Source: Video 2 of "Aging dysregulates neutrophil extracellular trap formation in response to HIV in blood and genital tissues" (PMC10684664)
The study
The authors expose neutrophils from the blood and genital tissue of pre- and postmenopausal women to HIV-like particles, and test which signalling routes take part in the release of NETs (extracellular DNA fibres that can trap virus).

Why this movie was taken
Purified human blood neutrophils were, on this match, pre-incubated for 30 min with Dual iODN, an inhibitor of the endosomal receptors TLR7 and TLR9, then given GFP-labelled, non-infectious HIV-like particles (5000 per cell). Single panel, IncuCyte, 10x objective, 37°C; cells appear in grey. Red should be Cytotox, which labels extracellular DNA and the DNA of cells with a compromised membrane. Green is HIV-GFP, visible only where many particles accumulate; yellow is red and green overlapping. The printed clock runs from 0 to 2 h, about 4 min per frame. Scale bar 400 µm; field 1.54 x 1.13 mm. The donor's age group is not stated.

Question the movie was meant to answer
With TLR7/9 inhibited, does red and green extracellular signal appear after HIV stimulation, and if so when, where and how much?

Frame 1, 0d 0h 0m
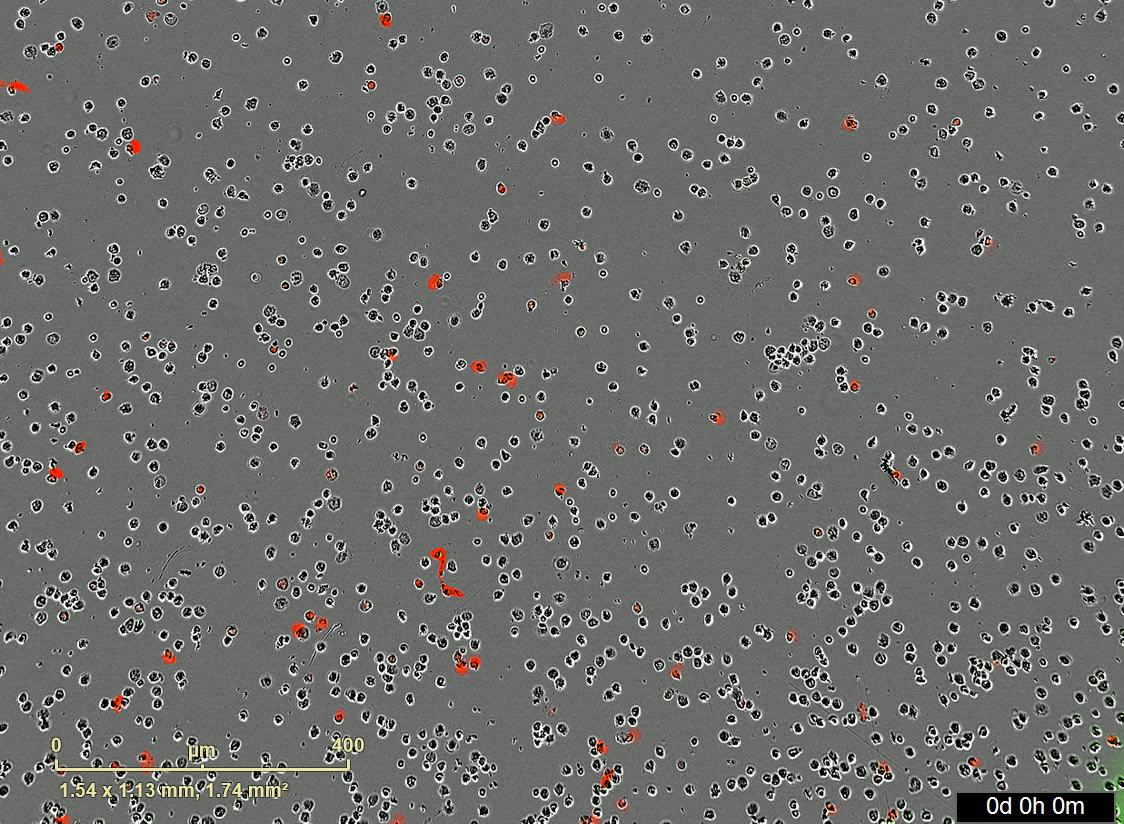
Human blood neutrophils are settling as a sparse layer, and the experiment asks whether they will cast out their DNA when they meet virus. Endosomal receptors are one possible trigger: TLR7 and TLR8 sense single-stranded RNA and TLR9 senses CpG DNA. Downstream signalling can lead to chromatin decondensation and release of DNA coated with granule proteins, a NET that can hold virions. If the file match is right, Dual iODN has blocked TLR7 and TLR9. Resting human neutrophils were reported to lack TLR7 and to answer RNA-like ligands through TLR8 (PMC4726390), so TLR8, which this inhibitor is not meant to block, could still sense the virus, as could surface receptors.

At clock zero the population is largely intact and quiet. Most cells are compact, rounded and exclude Cytotox, so their membranes are sealed; a few are irregular, probably beginning to spread, and some touch in small clusters. A minority, about 70 bodies among many hundreds, already carry Cytotox. Some are probably cells damaged during purification, while diffuse smears and one long, bent strand suggest DNA already outside cells. This is the baseline for any later response. HIV-GFP shows only as a faint haze at one edge of the field, so virus capture on DNA is not yet evident; dispersed single particles would be invisible here.

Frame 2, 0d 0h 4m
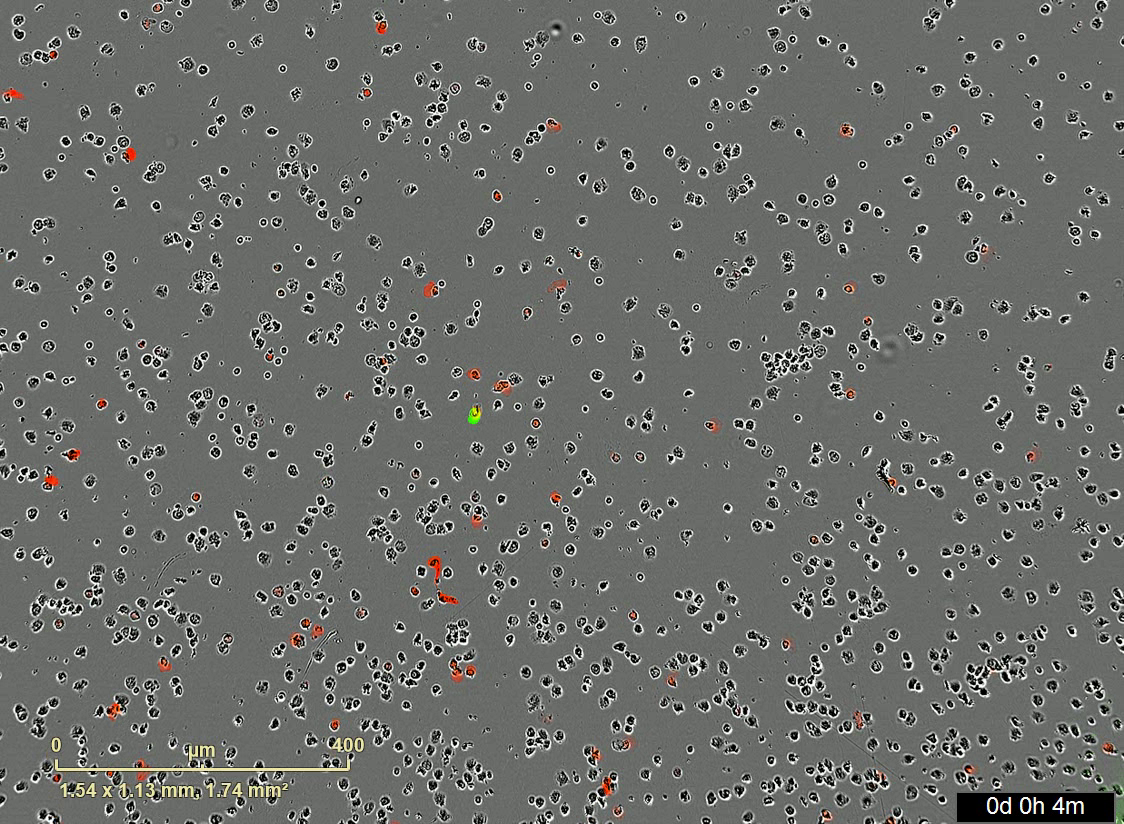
The neutrophils are switching from resting to adherent, spreading cells: across the field many have lost their smooth round outline within four minutes and become ruffled, lobed or elongated, while a typical cell has moved only about 2 µm. Actin-driven protrusion and integrin adhesion to the plate probably underlie this. It need not be a response to virus, because settling and warming also make neutrophils spread, and TLR7/9 inhibition would not be expected to block it.

DNA release has not increased; labelled DNA is fading instead. The Cytotox-positive bodies are largely those present at the start, but their labelled area has fallen by about 30%, and the bent strand keeps its form while losing about a third of its Cytotox. Bleaching, loss of dye, or nucleases digesting exposed DNA could each do this.

One compact accumulation of HIV-GFP, about half of it overlapping Cytotox, now sits where there was open space between cells. Since no cell was there to release DNA, it more likely drifted or settled in, perhaps as a virus-coated dead cell or DNA clump, although fluorescent debris is possible. It is weak evidence for new NET formation, and the strand shows no clear virus capture.

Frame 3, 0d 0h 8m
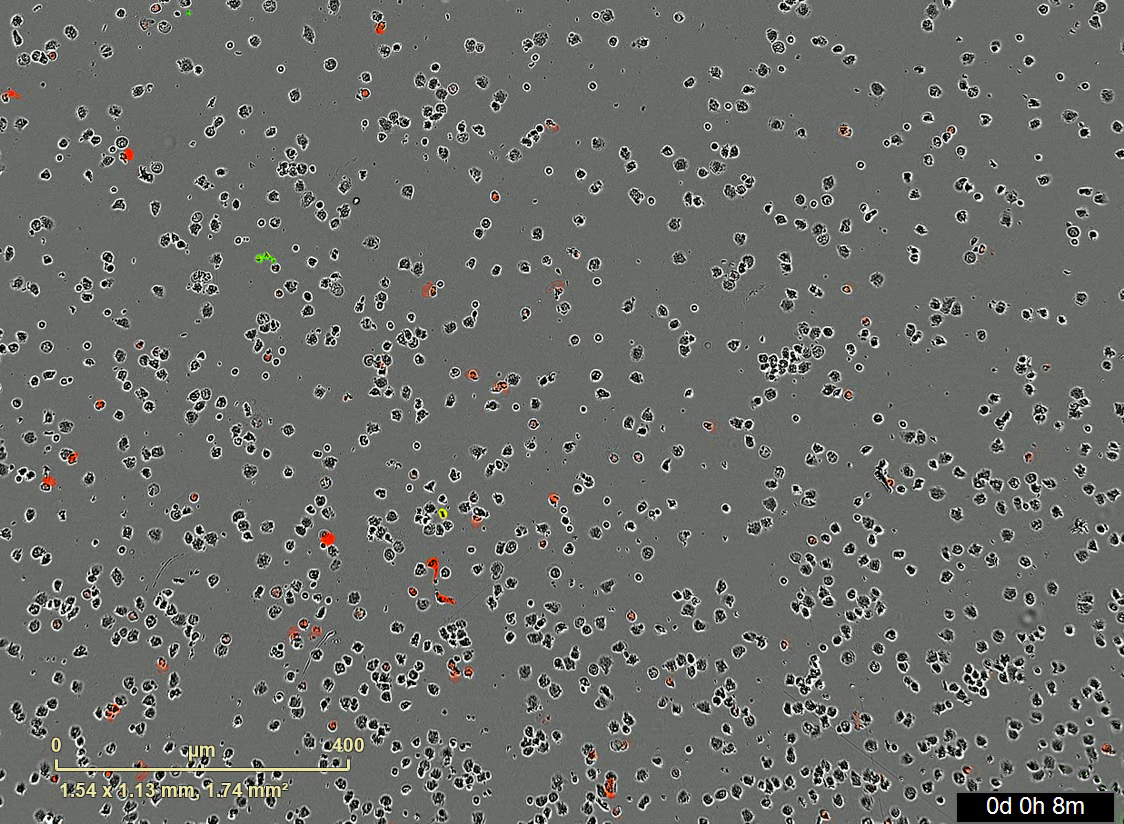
The neutrophils keep spreading and changing shape, but they are not travelling far: most stay beside the same neighbours, with a typical shift of about 2 µm in four minutes, and only about a tenth move more than half a cell width. This is adherent cells remodelling actin in place. Most still exclude Cytotox, so the inhibitor, if present, has not caused widespread membrane damage.

There is still no population-wide DNA release, and the earlier label continues to fade: Cytotox now covers about half its starting area, and the bent strand has lost about half its signal without changing form. One bright, compact Cytotox patch has appeared beside a small group of cells. It could be DNA from a newly ruptured neutrophil, but a dead cell or DNA clump settling there would look the same; persistence or spreading would help decide.

The HIV-GFP accumulation seen at 4 min has left its place, supporting the idea that it was loose. A ring-like body carrying both signals now lies within a cell cluster about 140 µm away and may be the same material sunk into focus. A separate HIV-GFP clump lies elsewhere. These are probably settling aggregates or virus-coated dead cells; capture on freshly released NETs is not shown.

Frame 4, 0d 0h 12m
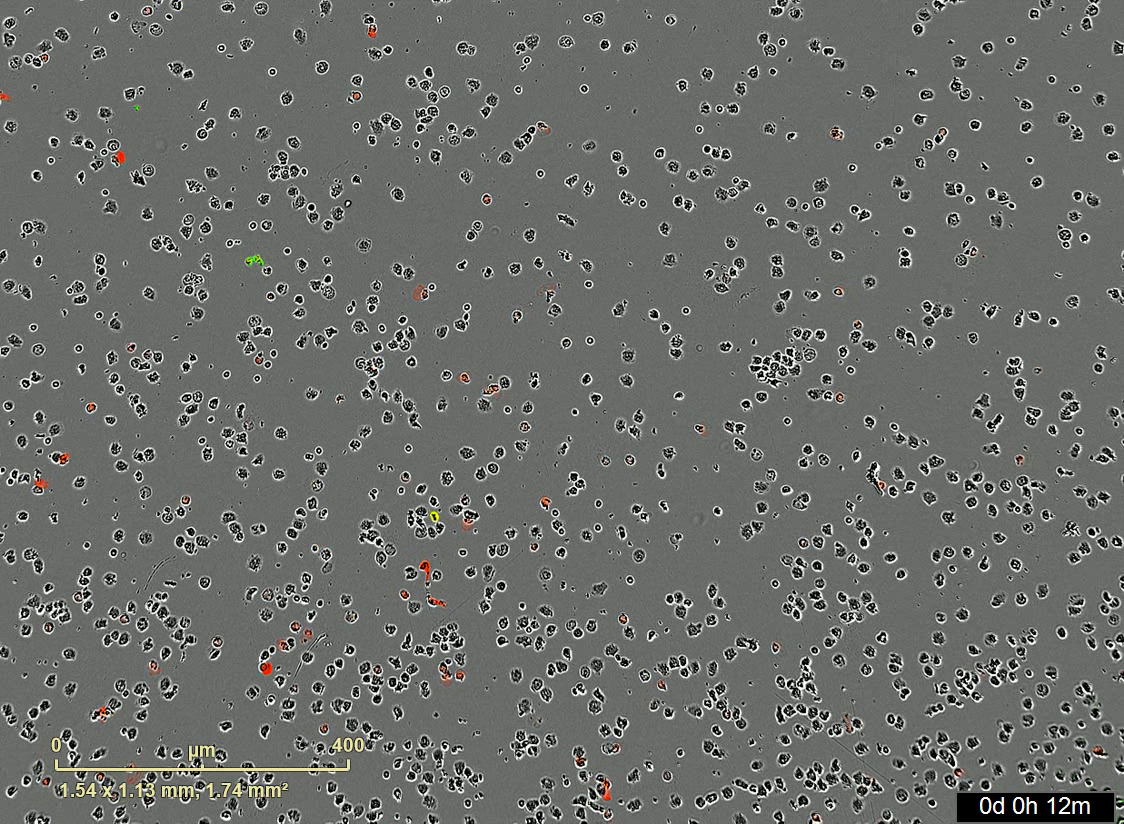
The neutrophils go on remodelling in place without a visible rise in DNA release. Individual cells change outline, some stretching, and small groups rearrange, but a typical cell moves only 1-2 µm in four minutes and the great majority still exclude Cytotox. Active actin remodelling with sealed membranes points to living cells rather than cells undergoing lysis.

The bright Cytotox patch suggested at 8 min as a possible fresh rupture has gone from its place, leaving no trail or residue, and a similar patch now sits beside other neutrophils about 190 µm away. If it is the same body, that is faster than neutrophils usually crawl, so it is probably a floating dead cell or DNA clump; rupture there now looks unlikely.

The HIV-GFP clump and the ring-like body carrying both signals keep their places among neighbouring cells, so both seem to have settled or stuck, and neither spreads into fibres. The bent DNA strand gains no virus signal and keeps only about a third of its first Cytotox, although its outline persists. That fits fading or digestion of its stained DNA better than the strand drifting away.

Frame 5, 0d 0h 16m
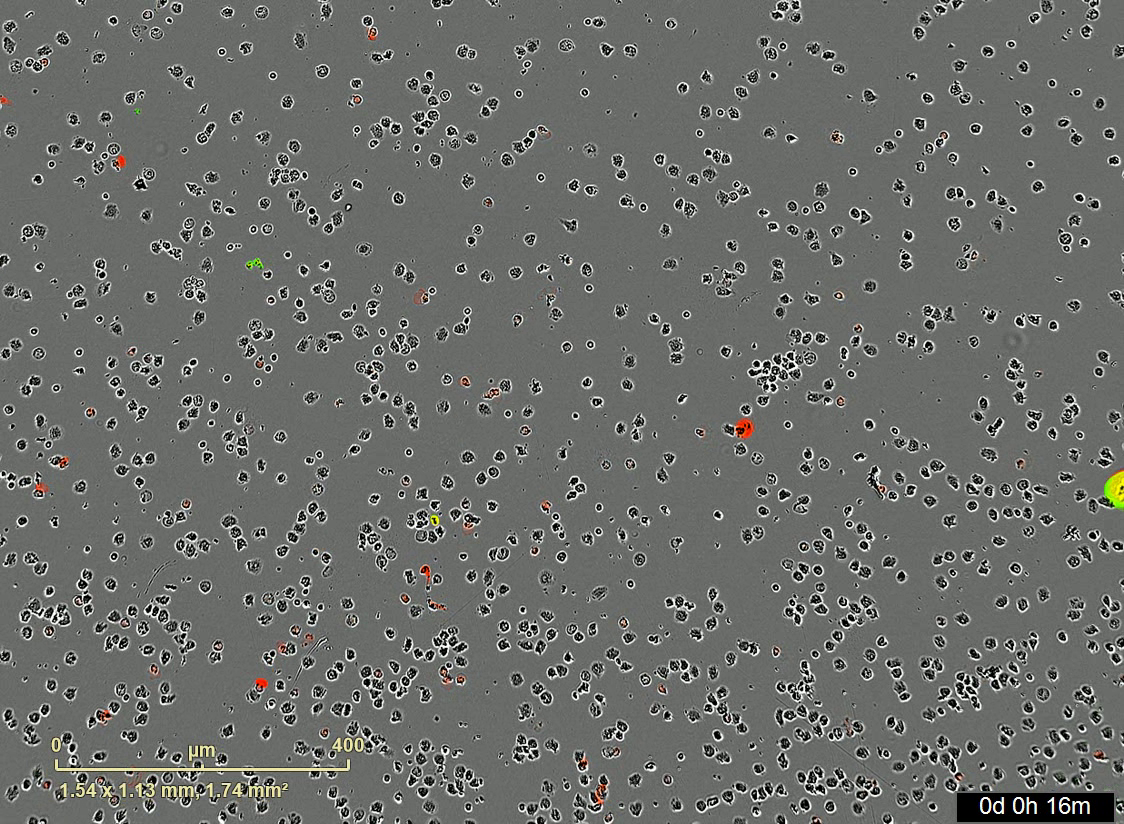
Two local signals have appeared, but the neutrophil population has not begun widespread DNA release; most cells still exclude Cytotox while reshaping more or less in place. Below the large cell cluster, a round Cytotox patch about 26 µm wide, broader than one neutrophil, now overlies one of a neighbouring pair that was unlabelled four minutes ago. This is the best candidate so far for new extracellular DNA: that cell may have ruptured and released decondensed chromatin. Its dark body still shows through, however, so a floating dead cell passing above it would look similar.

At the field edge, a body about 50 µm tall carries overlapping HIV-GFP and Cytotox, consistent with virus associated with DNA. It arrived abruptly as a blurred disc, and the cells beneath keep ordinary outlines with no matching mass among them, so it is probably an aggregate floating above focus, not a NET cast there.

The settled HIV-GFP clump and ring-like body stay put without extending fibres. The drifting Cytotox patch has moved only about 15 µm and is probably coming to rest, while the bent strand and the older labelled cells continue to fade.

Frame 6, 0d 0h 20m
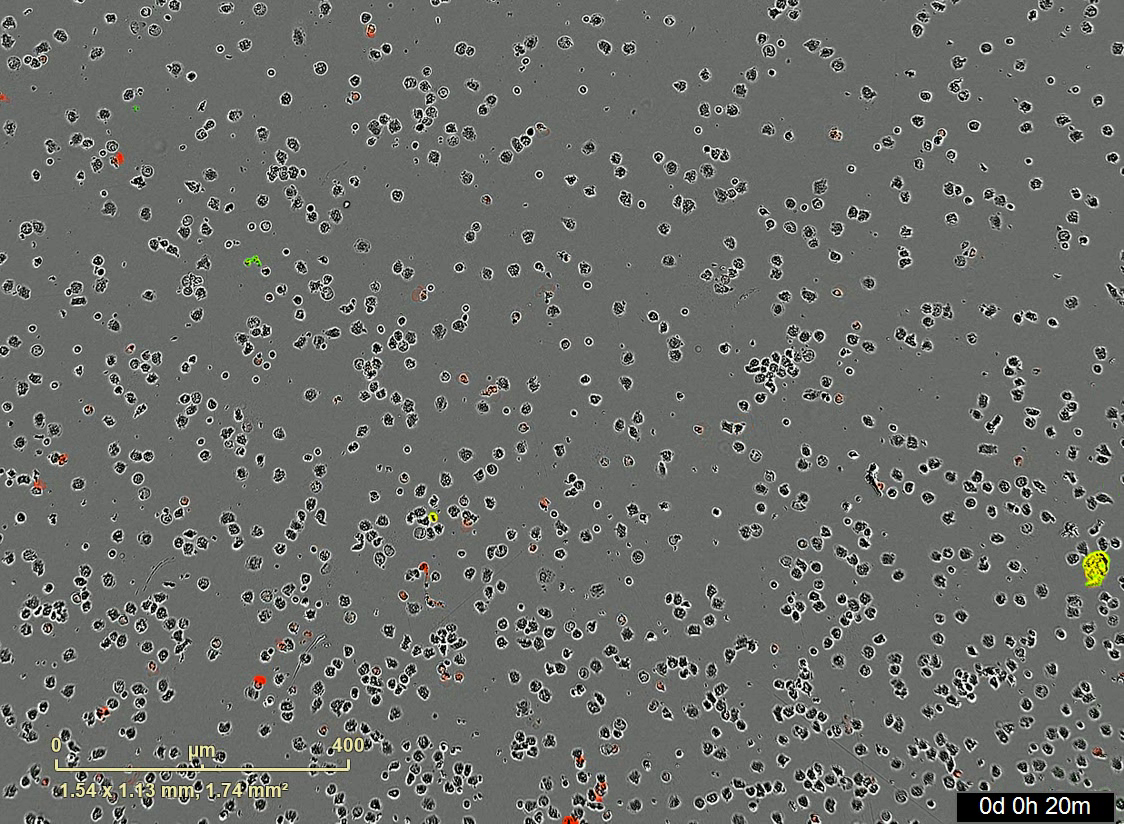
Cytotox-labelled DNA has been lost faster than it has been released: the labelled area is now about a fifth of its starting value, one arm of the bent strand has almost no label left, and its outline remains. Digestion of exposed DNA, dye loss or bleaching could all contribute. The neutrophils go on reshaping, a typical cell moving only about 1 µm in four minutes, and nearly all exclude Cytotox.

The best candidate for a rupture at 16 min now looks wrong: its Cytotox patch has gone, and the paired cells beneath it remain dark, textured and spread, with no lasting label. The patch was probably a dead cell or DNA clump floating past.

The large body carrying both HIV-GFP and Cytotox has left the field edge, and what is probably the same body now lies about 100 µm away, in a gap between cells. It has a rounded head, a short tail and sharp dark internal texture, so it has probably sunk toward the cell layer. The overlap fits virus associated with DNA, though a fluorescent dead-cell clump is possible. No cell occupied that gap four minutes ago, so this looks like delivery from elsewhere, not a NET cast on the spot. Whether it now sticks will help decide.

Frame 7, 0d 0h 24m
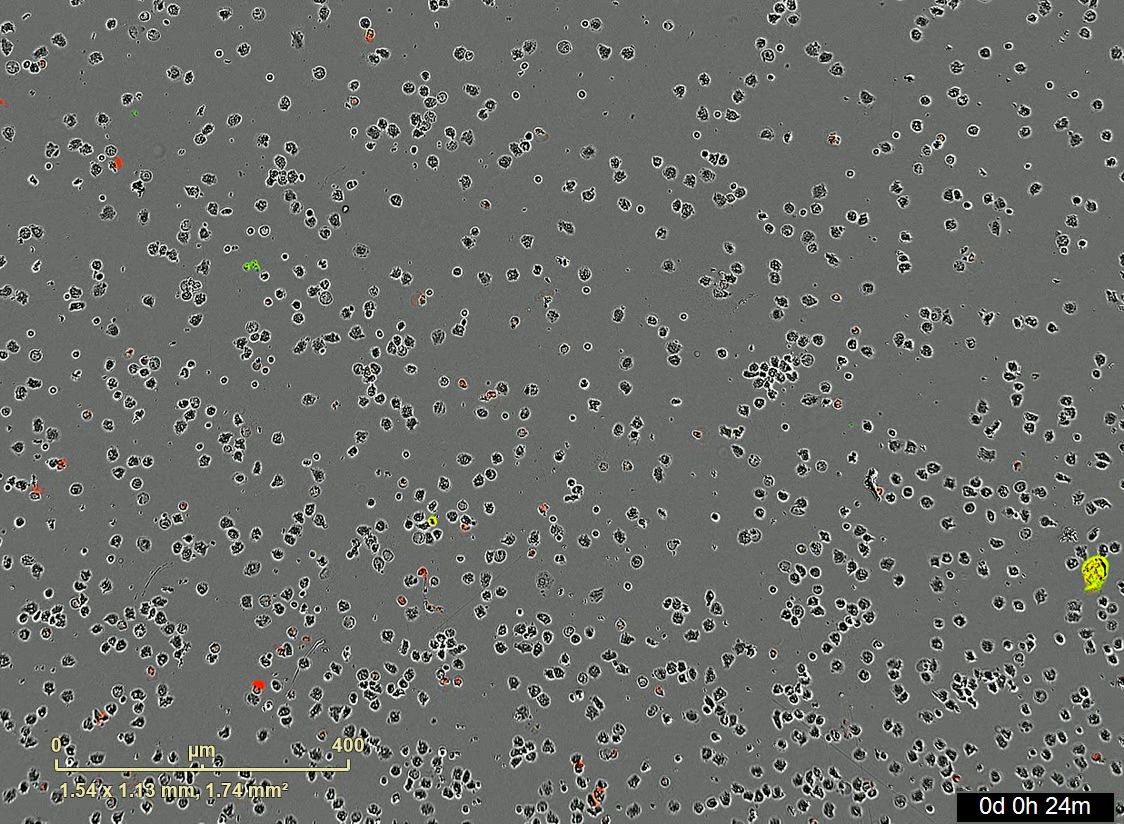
The large body carrying HIV-GFP and Cytotox has now settled or stuck among the neutrophils: it keeps its rounded head, short tail and place beside the same neighbours, after allowing for a slight shift of the whole field. This supports the earlier reading that it sank into the layer. It sends out no fibres and its labelled area does not grow, so the cells here show neither active NET casting nor further visible virus capture. Bordering neutrophils remain unlabelled and have not gathered around it, although in other settings neutrophils can swarm toward dead cells.

Elsewhere, neutrophils continue to remodel their outlines, some forming angular edges or short tails, while most keep their membranes sealed against Cytotox. No new DNA release stands out. At 24 minutes this fits TLR7/9 inhibition, but it could equally be too early for NETs, and without an uninhibited comparison this movie cannot separate the two.

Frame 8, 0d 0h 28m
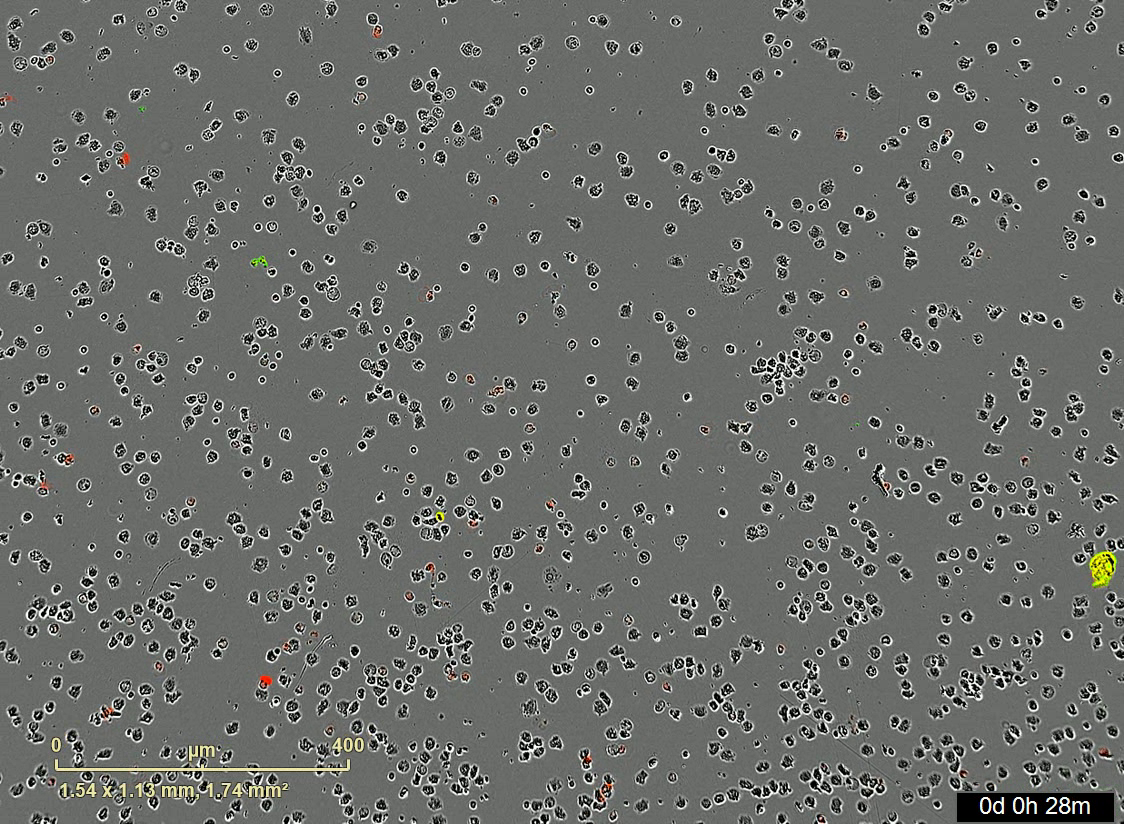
The neutrophils keep remodelling without releasing visible DNA. After allowing for another small shift of the whole field, most have moved less than a cell width in four minutes. They still change shape: one near the large labelled body has drawn in its narrow tail and become compact, and members of a loose group have rearranged among themselves. This looks like local protrusion and retraction by living, adherent cells more than sustained migration, and most still exclude Cytotox.

The large body carrying HIV-GFP and Cytotox keeps its form and its neighbours for a second interval, strengthening the view that it has stuck. It still extends no fibres, and the cells touching it neither take up Cytotox nor visibly strip signal from it. The earlier HIV-GFP clump also stays in place. Contact with concentrated virus-associated material has thus not triggered visible lysis by 28 minutes, though whether TLR7/9 inhibition explains this remains open.

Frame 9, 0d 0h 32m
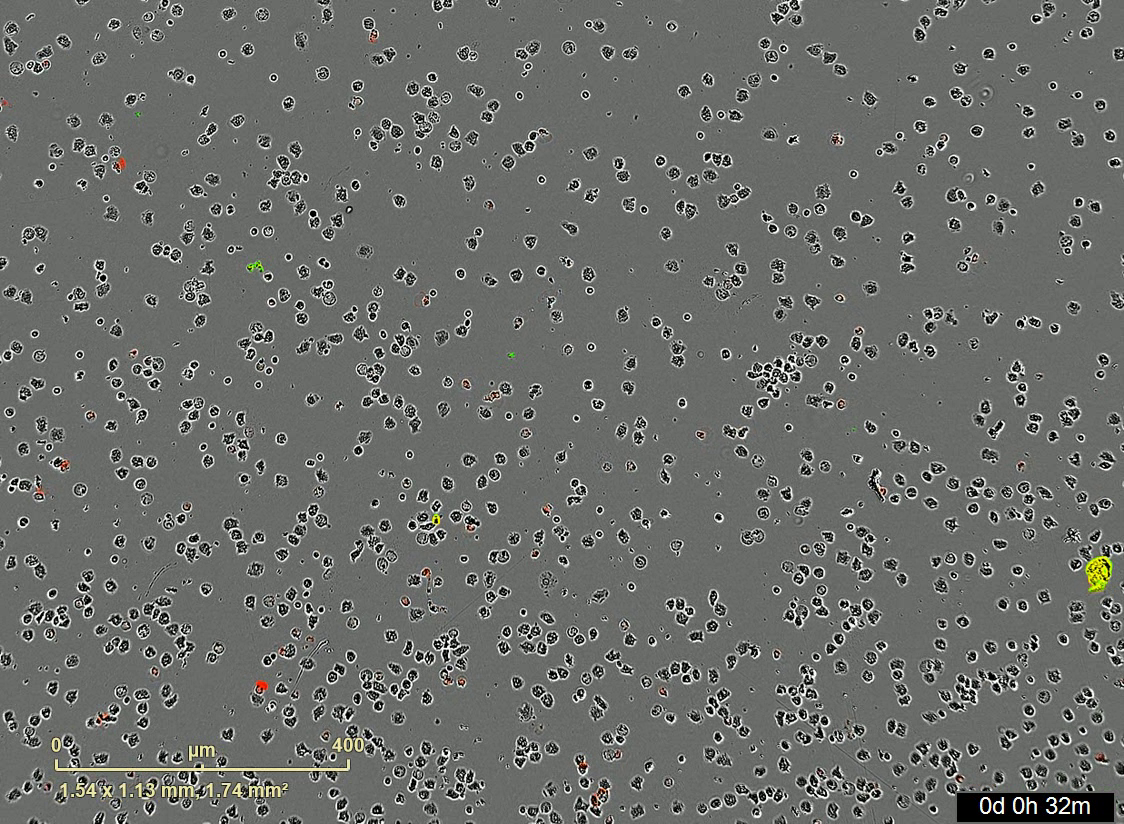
The neutrophils remain alive, adherent and sealed, and still show no wave of DNA release at 32 minutes. After allowing for another shift of the whole field, most cells stay beside the same neighbours while adjusting their outlines: near the large labelled body, one cell has pulled in its tail and rounded up, while another, compact before, has lengthened. This opposite behaviour in nearby cells fits independent cycles of actin protrusion and retraction, not a shared step toward lysis.

The large body carrying HIV-GFP and Cytotox keeps its outline for another interval, and its bordering cells still exclude Cytotox. A tiny HIV-GFP spot has appeared between cells near the middle of the field, without visible Cytotox overlap or a fibre. It is probably a drifting virus aggregate or fluorescent debris, not virus held on a NET. The continuing quiet is compatible with TLR7/9 inhibition but does not demonstrate it.

